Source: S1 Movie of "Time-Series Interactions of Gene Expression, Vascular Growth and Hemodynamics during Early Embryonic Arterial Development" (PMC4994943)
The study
The authors image the right vitelline artery of living chick embryos (White Leghorn) in ovo by optical coherence tomography (OCT), at Hamburger-Hamilton stages HH16, HH17.5 and HH19. They measure vessel radius, blood velocity, wall shear stress and blood pressure, and compare these with gene expression in dissected arteries.

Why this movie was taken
It shows blood within the artery during normal development, the kind of image series used for particle image velocimetry. No fluorescent marker is used. Blood cells appear as blue dots; colour codes signal in counts (bar at right, black/blue low to red high). The caption calls it a projected view; the methods describe single OCT frames at the vessel centre, with the vessel region traced and masked. Single panel, axes in pixels, no clock or micrometre scale. The embryo's stage is not stated. Flow series were recorded at 67, 55 or 33 frames per second; which applies here, and the playback speed, are not stated.

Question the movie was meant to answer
How do the blood cells move inside the artery over time?

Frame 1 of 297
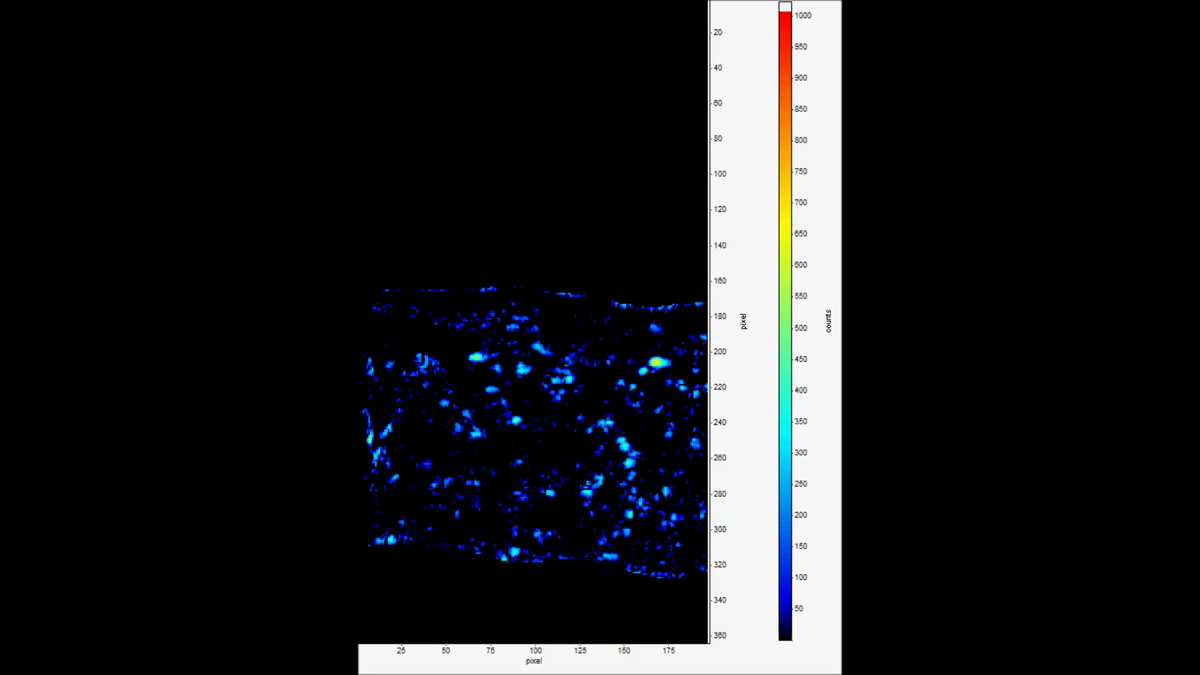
The vitelline artery carries blood from the embryo's dorsal aorta out to the yolk sac, where it picks up oxygen and nutrients before returning through the veins. At these stages a looped, still valveless heart tube drives the flow, so each beat should reach the artery as a pulse. The wall is mainly endothelium with few supporting mural cells, and in other work such endothelium senses the drag of flowing blood and adjusts its gene expression and vessel calibre. The experiment uses the blood cells as natural tracers: their displacement between frames gives velocity, from which wall shear stress can be estimated.

In this frame the lumen holds a dilute suspension of blood cells, probably mostly round, nucleated primitive erythrocytes. Their backscatter appears as separate spots and small clusters with wide, weakly scattering gaps of plasma between them. They occupy both the core and the zones near the wall, with no obvious packed central column. The strongest signals may be overlapping cells or cells well placed in the beam, so brightness does not identify cell type. The thin borders above and below mark the wall or the edge of the traced mask. One frame cannot show flow direction, speed or cardiac phase.

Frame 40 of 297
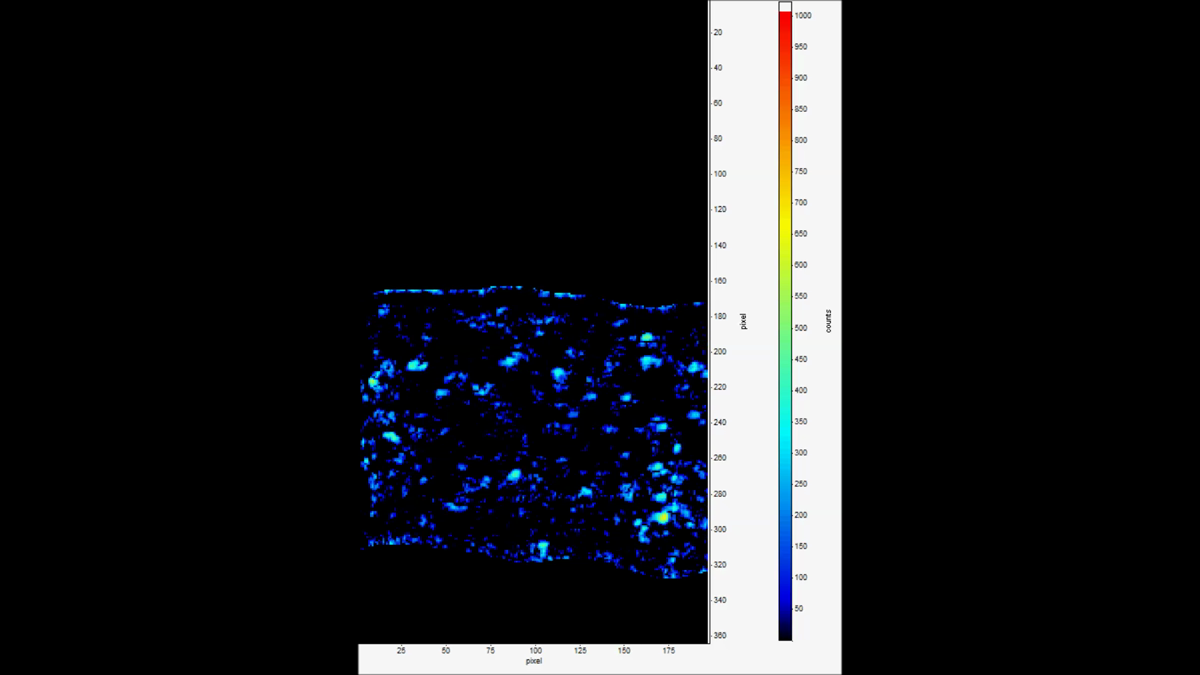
The artery's blood first drifts one way, then turns round and surges the other way, as expected if heartbeats drive it. The drift builds from almost nothing. A curved chain of cells in the core stays recognisable for about fourteen frames while creeping along the vessel axis, and by frames 19–25 core cells move about 4% of the visible segment with each new image (each is held for three movie frames). The movement then eases by frame 31. Cells near the upper and lower walls lag those in the core, so the flow is sheared and the endothelium feels a gentle drag in this direction.

By frame 34 cells across the lumen, including two bright ones in the core, have turned back together. By 37 the core has tentatively shifted about 13% of the segment in the new direction, and by 40 no cell can be matched with confidence.

The abrupt, much faster movement is probably an ejection pulse travelling away from the heart, which would make the slow opening drift diastolic backflow. The borders keep their contour, which does not rule out pulsatile wall motion, because the lumen was traced and masked.

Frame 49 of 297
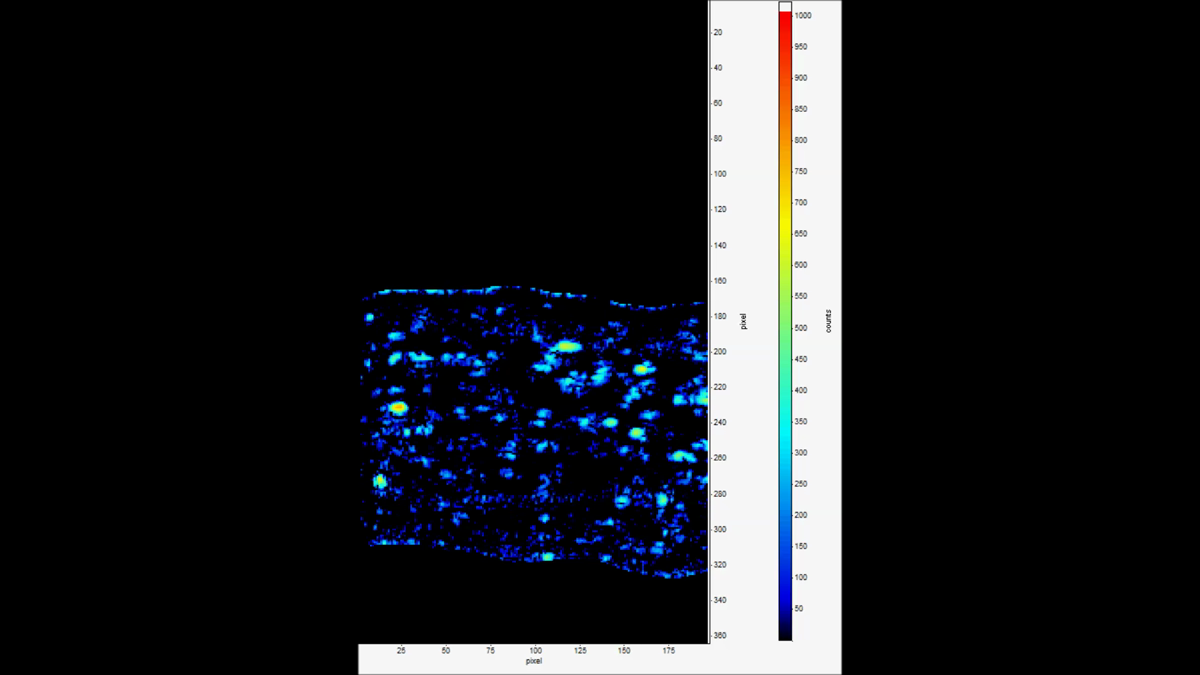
The blood is in the fast part of its cycle, probably near the peak of the pulse. The cells in the core are replaced so completely between images that none can be followed with confidence. In the lower lumen, a strongly scattering cluster seems to advance only slightly from frame 40 to 43. It lies well clear of the wall, where sheared flow should carry it much farther during a surge, so a similar cell arriving is likelier than a slow cell. The gradient at the wall, which sets the wall shear stress, therefore cannot be read here, though stress is probably high.

By frame 49 larger, stronger-scattering spots fill the upper half and core. This is probably a denser group of cells arriving, since nothing else suggests that flow has slowed. The faint row of specks in the lower lumen stays at the same depth, so it is probably an imaging artefact rather than stalled cells.

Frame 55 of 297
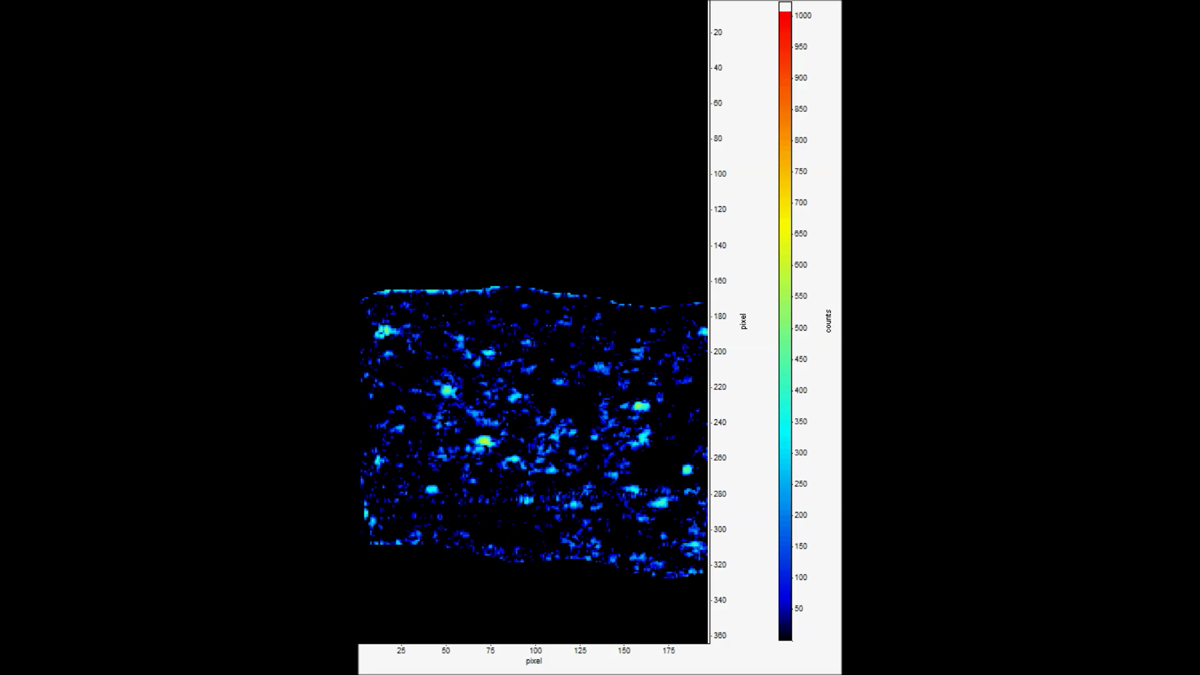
The blood is still in rapid flow, with the artery exchanging its visible cells faster than single cells can be followed. The strongly scattering group that filled the upper lumen and core at frame 49 is gone by frame 52, and the cells present then cannot be matched one by one at frame 55. This contrasts with the opening spell, when one arrangement stayed recognisable for about fourteen frames. Sideways passage through the thin optical section could add to the turnover. Taken together, the cells between 52 and 55 fit a shift of roughly 30% of the visible segment in the surge's direction, though only weakly.

The quick loss of that group fits a dense parcel of cells being swept through. The weaker, more fragmented signals that follow could mean fewer cells in the plane or fast motion washing out the OCT signal. Near the lower wall, a spot at frame 52 has two possible predecessors, so it neither supports nor weakens a sheared flow. The pulse is probably still in ejection, with wall shear stress high.

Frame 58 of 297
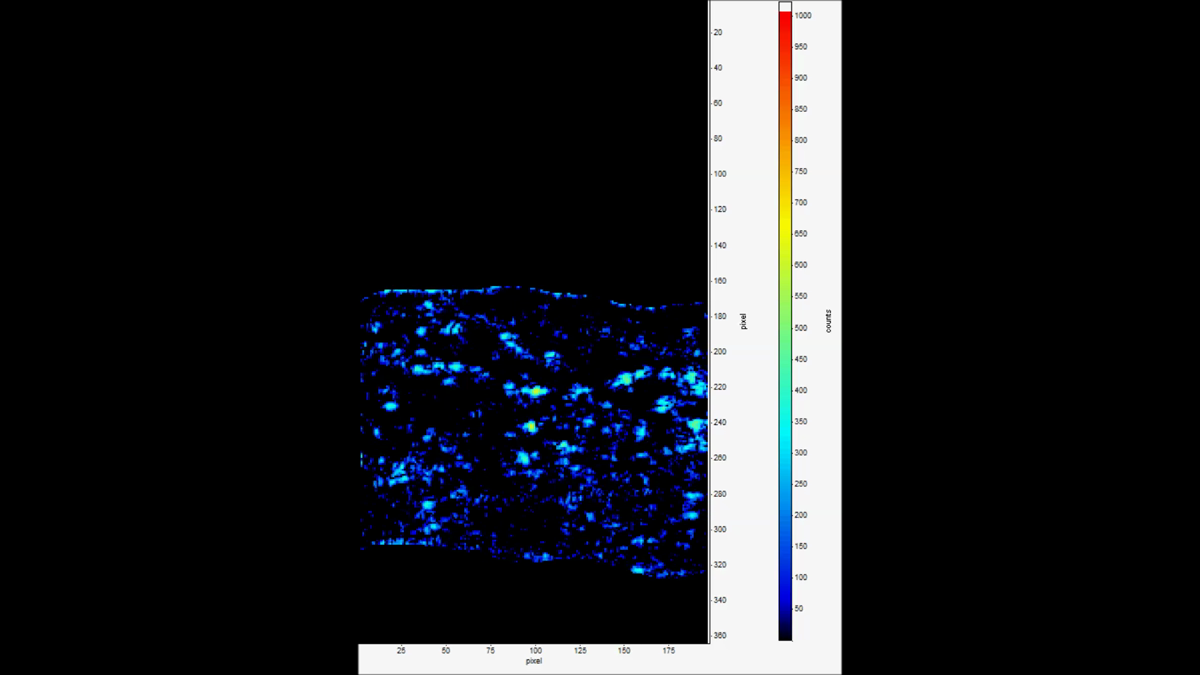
The artery is still replacing most of its visible blood cells from one image to the next, but the surge is probably past its peak. Cells in the upper lumen tentatively share a forward shift of about 13% of the visible segment. A compact bright core cell at frame 55 has a possible successor at the same depth about a quarter of the segment farther on. That larger step is what sheared flow would give in the core, yet a different cell arriving cannot be excluded.

The incoming cells form larger, more separate spots, strung loosely across the upper lumen with wide plasma gaps, where the earlier signal was more fragmented. Slowing flow would blur the OCT signal less, but a parcel with more cells in the plane would look the same.

Along the lower wall the cells have also changed, so no slow near-wall layer can be picked out there. Wall shear stress is probably falling but still substantial.

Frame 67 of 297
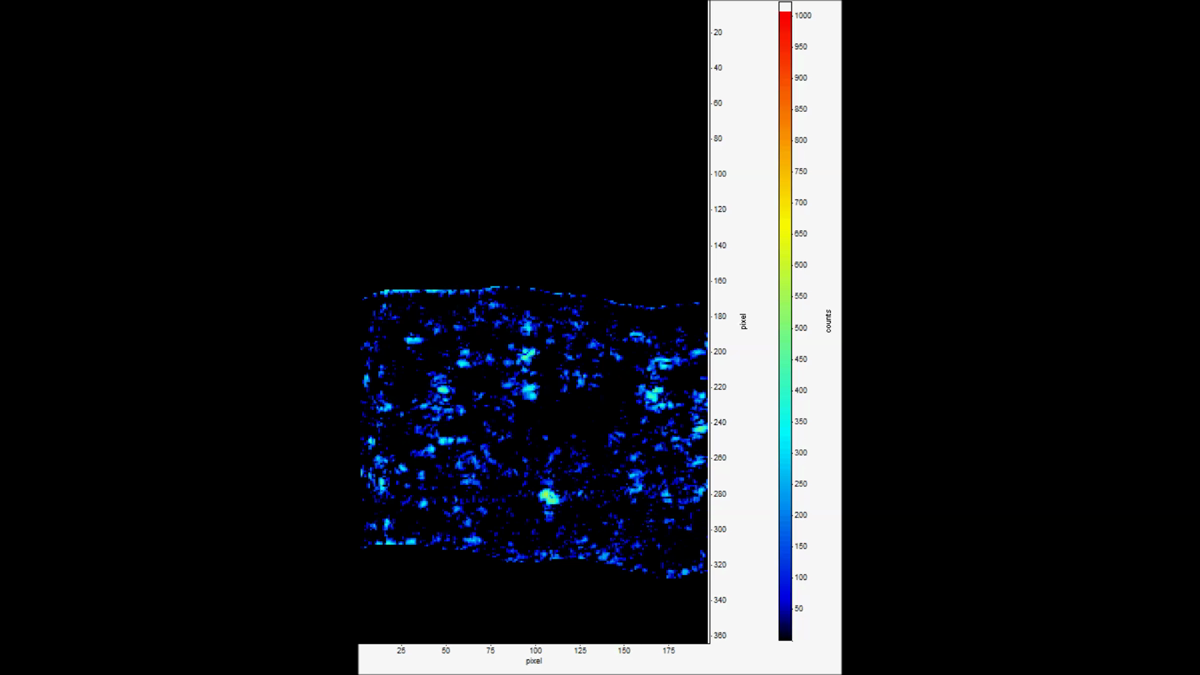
The blood slows steadily during this interval, so the pulse is waning and neighbouring cells become followable. Individual cells still mostly turn over between frames 58 and 61, but the population as a whole already shares a forward shift of about 15% of the visible segment in the core. By 64 to 67 that has fallen to about 10%. A cluster near the upper wall can tentatively be tracked through frames 61, 64 and 67, and from 64 to 67 a bright cluster deep in the lower lumen moves the same way.

The profile is clearly sheared. From 64 to 67 cells close beneath the upper wall advance about 2–4% of the segment and those in the lower lumen about 6%, against about 10% in the core. The endothelium therefore still feels a velocity gradient, with wall shear stress falling but not gone, and the cells still move faster than in the opening drift.

The bright lower cluster has no clear predecessor at frame 61 and may have entered the optical section sideways. By frame 67 a cell-poor plasma gap occupies part of the core.

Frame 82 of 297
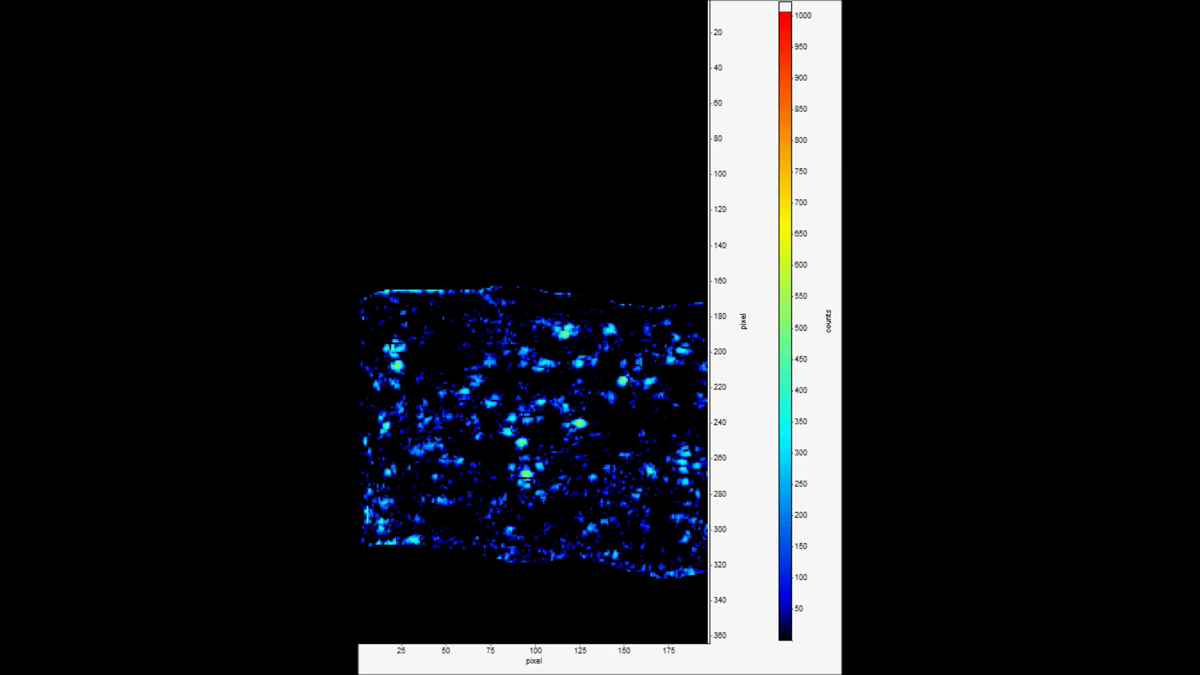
The blood is decelerating towards another near-idle spell, as the push from the last heartbeat probably fades. One cell or tight cluster in the core can be followed from frame 72 to 82. It moves about 11 pixels along the vessel in the first three frames, 7 and then 5 in successive two-frame steps, and only about 3 in the final three. It keeps the same direction, with no visible backflow.

The slowing is shared: between frames 79 and 82, a cluster near the upper wall and several core cells also creep forward only 1 to 3 pixels. The cell-poor plasma gap stays recognisable as it drifts with them. With velocity falling at these depths, wall shear stress is probably falling too, though the lowest layer is poorly tracked. A strong scatterer at frame 77 and another at 79 each appear only once, so some cells probably still cross the thin section sideways.

This strengthens the waning-pulse reading, but a beat period cannot be counted because pulses may have been missed between sampled frames.

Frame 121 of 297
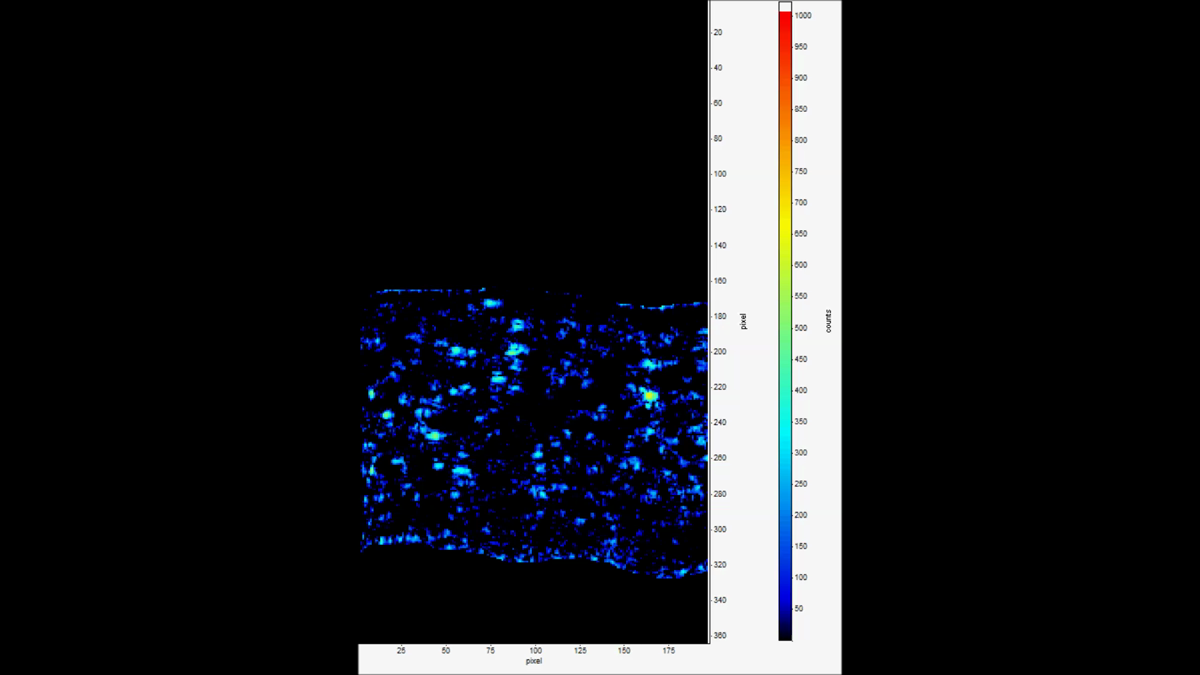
The blood comes to a near standstill and then reverses. Cells in the upper lumen and core inch forward only slightly after frame 82 and are still by about 88. By 95 the same cells have begun to turn back, and the opposite motion builds through 101 and 108.

Movement peaks between about 106 and 115. Core cells then retreat about 4% of the visible segment with each new image, cells just under the upper wall about half as far, and those deep in the lower lumen also lag. By 121 all have slowed. This graded motion fits a sheared flow and argues against the embryo simply shifting.

The retreat runs against the earlier surge, in the same direction as the opening drift, so it is probably diastolic backflow. A valveless heart might allow it, but in the HH18 chick the outflow tract squeezes shut after ejection and prevents backflow (PMC3402486). Elastic recoil or reflected waves in the arterial tree are therefore at least as plausible as regurgitation. Whatever the cause, the wall should experience oscillating shear.

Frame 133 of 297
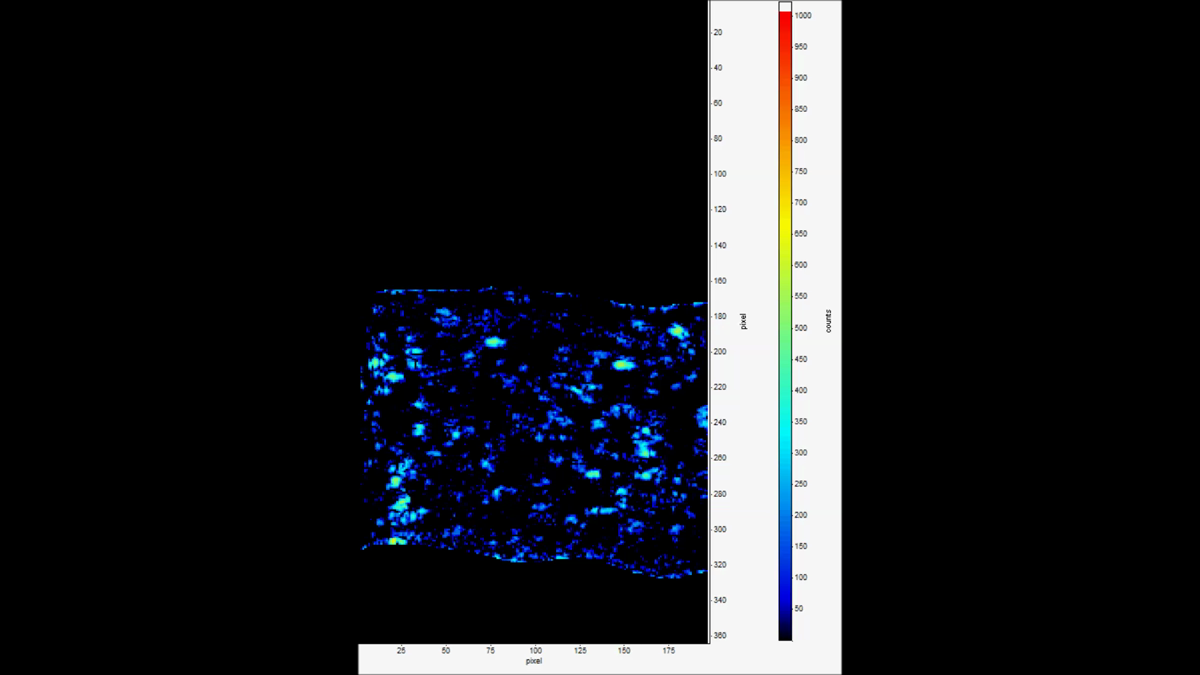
The artery's blood passes from the end of its backflow into a new fast phase, probably the upstroke of the next heartbeat's pulse. Between frames 121 and 125 the cells have already turned and edge forward slightly, so the reversal has spent itself. By 127 they surge together: core cells advance about a tenth of the visible segment in one image and those in the upper lumen about 7%. This gradient fits a sheared flow driven by a fresh pressure rise, with wall shear stress climbing abruptly, though the layer at the lower wall cannot be tracked in this step.

By 131 and 133 cells can no longer be matched securely, as in the earlier fast phase. Sudden acceleration followed by the earlier gradual decay suits ejection, so this direction probably leads away from the heart.

About 90 movie frames separate this onset from the one near frame 32. Each image is held for three movie frames, so a beat spans about 30 recorded images. If none were dropped, the three listed recording rates would give 134, 110 or 66 beats per minute; a typical heart at HH18 beats at about 2.5 Hz, or 150 per minute (PMC3402486).

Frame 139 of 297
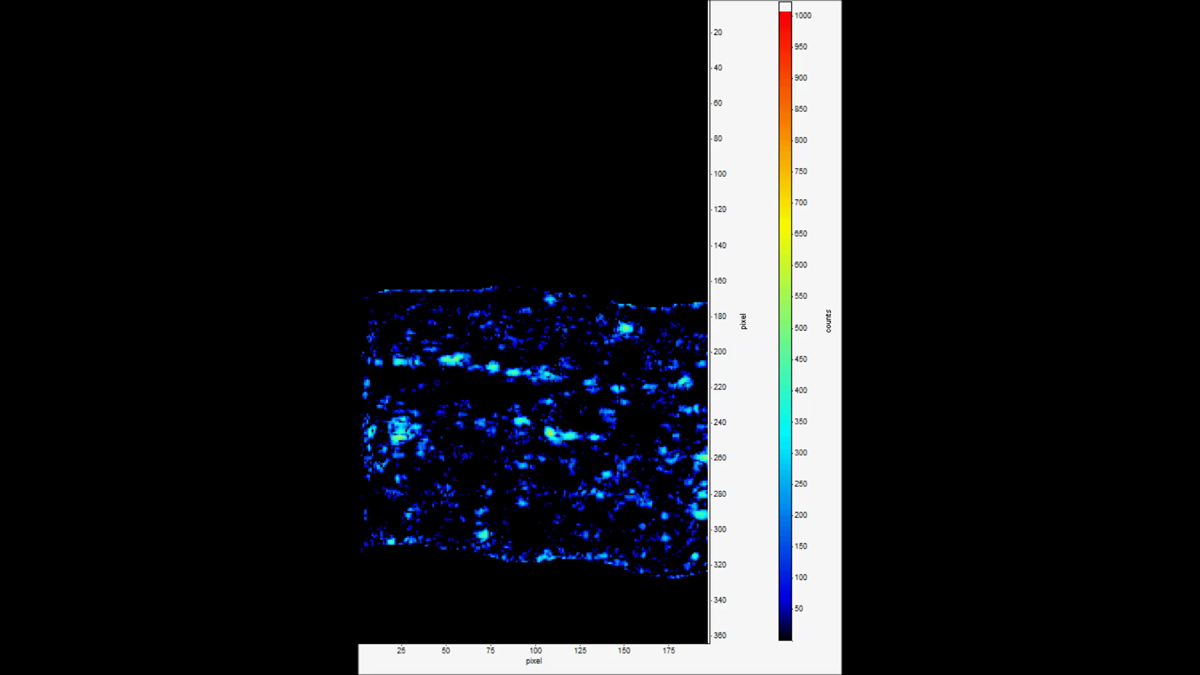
The artery stays in the fast phase that the surge began, with its visible blood cells largely replaced at each three-frame step. A compact scatterer in the upper lumen at frame 136 shows how ambiguous matching has become: two cells from frame 133, one on either side of it along the vessel, could each be its source. They imply shifts of roughly 40 and 30 pixels in opposite directions, so neither gives a reliable velocity. I see no shared slow displacement like the one that marked the waning pulse earlier, so wall shear stress probably remains high, though it cannot be measured from these matches.

By frame 139 cells in the upper lumen form a loose file along the vessel axis, with a cell-poor band of plasma just beneath. Shear may have drawn out a cluster seen nearby at frame 136, but separate cells arriving along neighbouring streamlines is equally possible. The near-wall layers have also changed cells, leaving the velocity gradient unresolved.

